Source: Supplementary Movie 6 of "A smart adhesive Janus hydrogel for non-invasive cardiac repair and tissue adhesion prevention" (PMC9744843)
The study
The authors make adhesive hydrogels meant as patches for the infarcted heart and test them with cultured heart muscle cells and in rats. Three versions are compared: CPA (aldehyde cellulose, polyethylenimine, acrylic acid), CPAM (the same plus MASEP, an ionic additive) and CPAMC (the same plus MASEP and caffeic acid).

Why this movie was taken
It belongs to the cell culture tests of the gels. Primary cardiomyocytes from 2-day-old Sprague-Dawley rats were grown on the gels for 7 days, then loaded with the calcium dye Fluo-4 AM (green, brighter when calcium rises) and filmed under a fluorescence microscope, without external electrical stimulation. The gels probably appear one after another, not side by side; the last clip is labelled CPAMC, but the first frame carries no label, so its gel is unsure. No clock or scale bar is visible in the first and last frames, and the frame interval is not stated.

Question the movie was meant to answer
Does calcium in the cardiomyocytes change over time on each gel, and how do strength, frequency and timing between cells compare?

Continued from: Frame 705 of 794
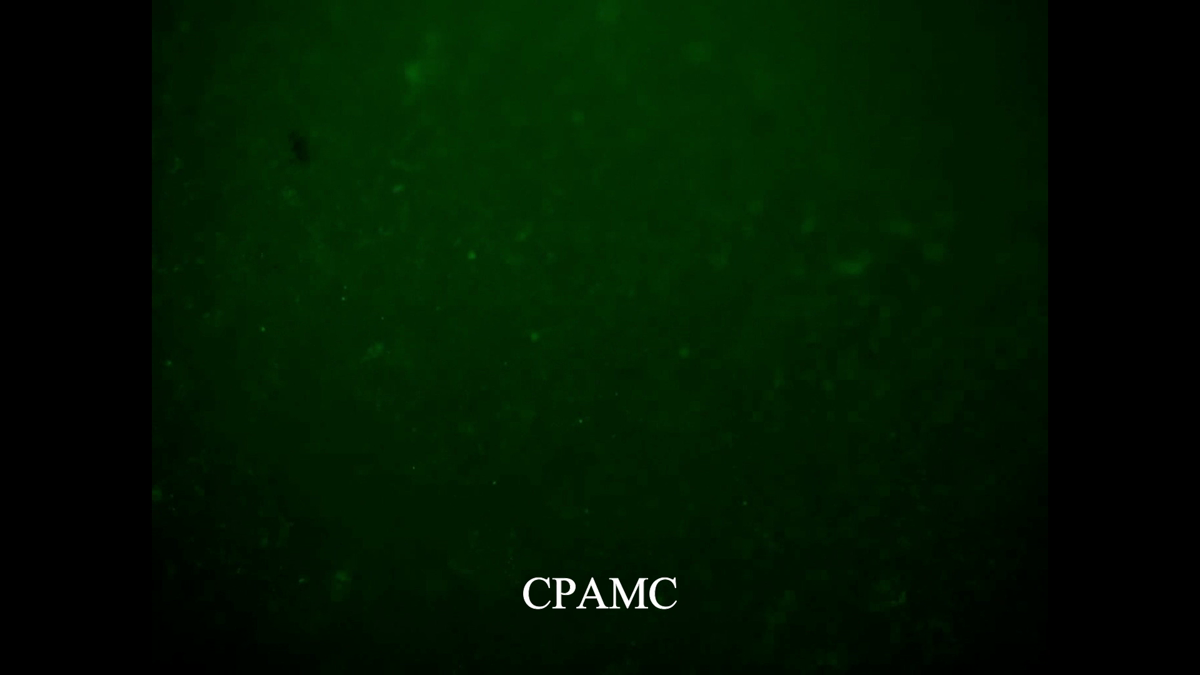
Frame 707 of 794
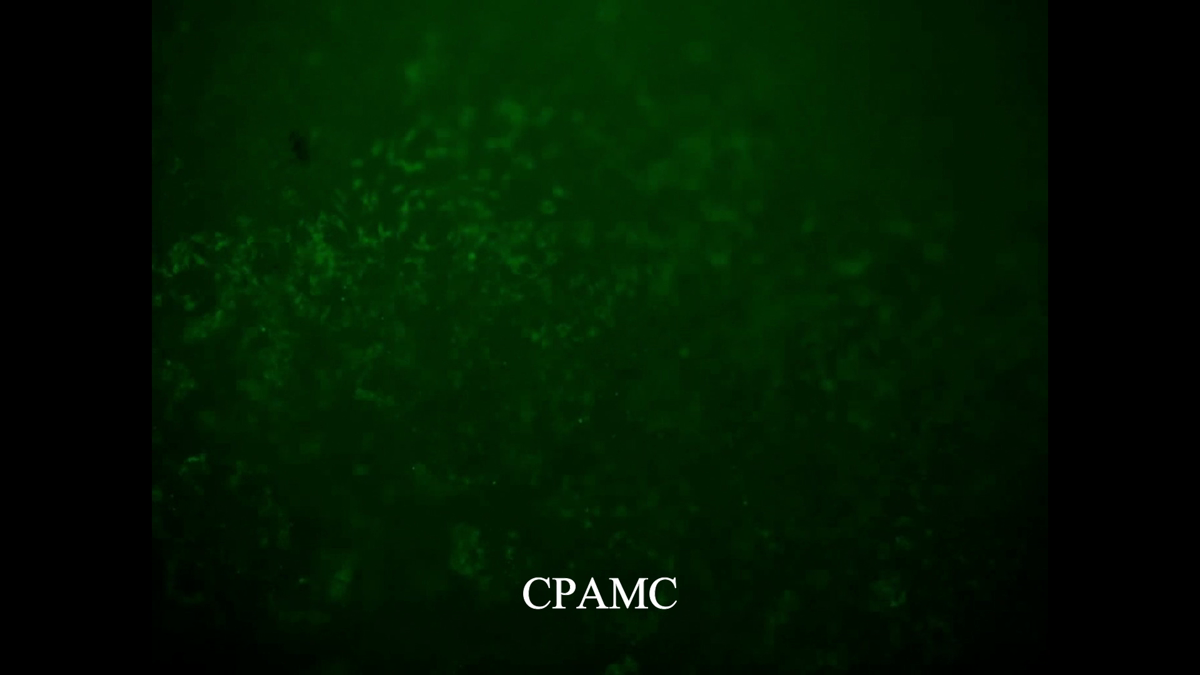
The cardiomyocytes on CPAMC fire another widespread calcium transient from near-baseline, the eleventh visible upstroke, so the last quiet was a pause and not failing activity. Right-hand cells are already slightly raised at the start. Within two frames, spindle-shaped cells along the dense band go from almost invisible to distinct, and lower cells and blurred cells right of the band rise more weakly. Cells along the upper left edge are still dark. So the beat probably begins on the right, as before the fifth and seventh transients, crosses the band through gap junctions with fast ryanodine-receptor release, and reaches the upper left edge last.

The blurred body above the band stays raised without a clear change, so it does not follow the population. The steady haze argues against a lamp change.

This upstroke comes about 24 frames after the tenth, twice the interval just before the quiet and close to the 26-frame gap after the fourth. Two such gaps, each after a quickening run, point to grouped beating with dropped or paused beats more than to a steady pacemaker. Comparison with CPAM still assumes equal playback speed.

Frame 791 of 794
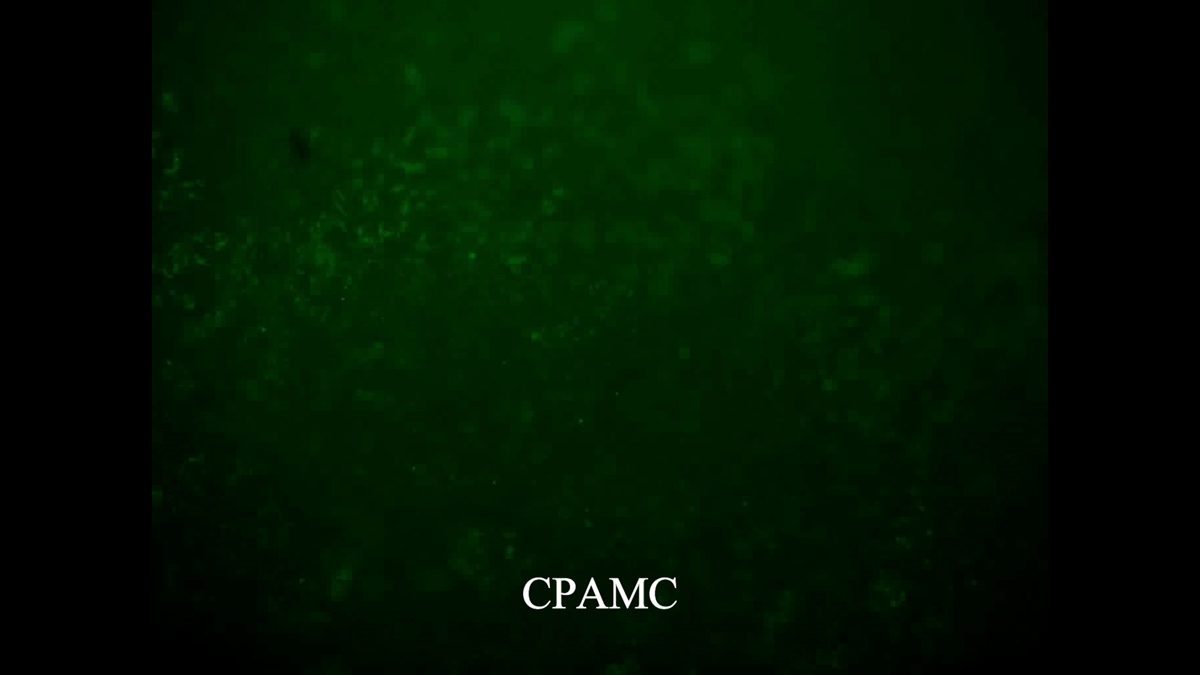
The cardiomyocytes on CPAMC clear their eleventh transient and fire five more, so sixteen upstrokes are visible and activity continues to the end of the clip. The intervals are about 16, 16, 14, 20 and 16 frames. Each rise takes only a few frames and each decline somewhat longer, as expected from quick ryanodine-receptor release and slower removal by SERCA and the sodium-calcium exchanger. Calcium returns to baseline for several frames before the fifteenth transient, and the longer interval there is a shorter version of the earlier pauses. The twelfth transient is weak and the thirteenth stronger again, continuing the alternation for a time. The background dims slightly after that, so later strengths are harder to compare.

Cells along the upper left edge reach their peak a few frames after the band in most of these beats, which supports delayed activation at the end of the conducted path. In the last beat, lower cells rise first and have begun to fall while the upper band, the right-hand cells and the upper left edge are still rising, so the starting point is not fixed. Coupling on CPAMC therefore looks broad but incomplete. On CPAM many beats missed the upper left, and CPA cells fired in more separate groups. Differences in rate still assume equal playback speed.

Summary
Neonatal rat cardiomyocytes cycle calcium without pacing on all three gels. Spontaneous depolarisation presumably opens L-type channels and triggers ryanodine-receptor release. SERCA and the sodium-calcium exchanger then clear calcium, and gap junctions pass excitation between neighbours. Fluo-4 shows only the calcium; these mechanisms come from other work.

On CPA (frames 1 to 249), a branched cell, a cluster and a larger, initially quiet population rise at different times. The population fires once, near 141, in the centre and left before the lower field, holds a plateau, then clears by about 241.

On CPAM (about 250 to 540), many cells share seven main transients, with upstrokes about 26 to 48 frames apart. The first, third and fifth fill the field; the second and fourth hardly reach the upper left. Timing scatters between about 430 and 490, and the end (507 to 539) is quiet.

On CPAMC (about 540 to 794), a dense band and surrounding cells fire sixteen shared transients, 12 to 26 frames apart, in quickening runs separated by short pauses (595 to 607 and 695 to 705, with a shorter one at 765 to 771).

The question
The movie answers partly. Calcium clearly changes over time on every gel: CPA in frames 1 to 249, CPAM in 261 to 520, CPAMC in 543 to 793.

Timing is the best-supported difference. CPA cells fire in separate groups, CPAM cells fire broadly but with beats that miss a region, and most CPAMC cells join nearly every beat.

Frequency looks highest on CPAMC: a mean interval of about 16 frames, against about 39 on CPAM; the CPA population fires once in 249 frames. But the declines are also roughly two to three times shorter on CPAMC, which a faster playback alone could produce. The frame interval is unknown, and a companion movie of the paper marks one clip as 8×, so equal speed cannot be assumed.

Strength is unresolved: more cells visibly respond on CPAMC, but density, dye loading, focus and haze differ. One field per gel cannot establish a gel effect.

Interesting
First, CPAM's upper left follows roughly every other beat (full near 263, 337 and 407; weak or absent near 291 and 369), and a small left-of-centre group peaks about 30 frames after the second, fourth and sixth upstrokes. The pattern is fairly certain, its cause is not: 2:1 conduction block at a weakly coupled border, or alternating calcium release. Fast voltage imaging alongside calcium, with connexin-43 staining, could decide.

Second, CPAMC beats in groups: intervals shorten from 16 to 12 frames, then a gap of 24 to 26 follows (583 to 609, 683 to 707), and strong and weak transients alternate (609 to 683). Dropped beats, a pausing pacemaker and calcium alternans are candidates. Pauses between bursts are known in neonatal rat monolayers on soft substrates [PMC4452796]. The gaps are clear, the alternation moderately so because of compression. Uncompressed recording with pacing at set intervals would test both.

Third, CPAMC excitation often seems to start on the right and reach the upper left edge last (607 to 609, 705 to 709), while a group beside the dark spot fires once, late and long (549 to about 583), and then stays mostly silent. Weak junctions or local pacemakers could explain this. Confidence is moderate, since the lags are only two to four frames; faster imaging with a gap-junction blocker would test it.

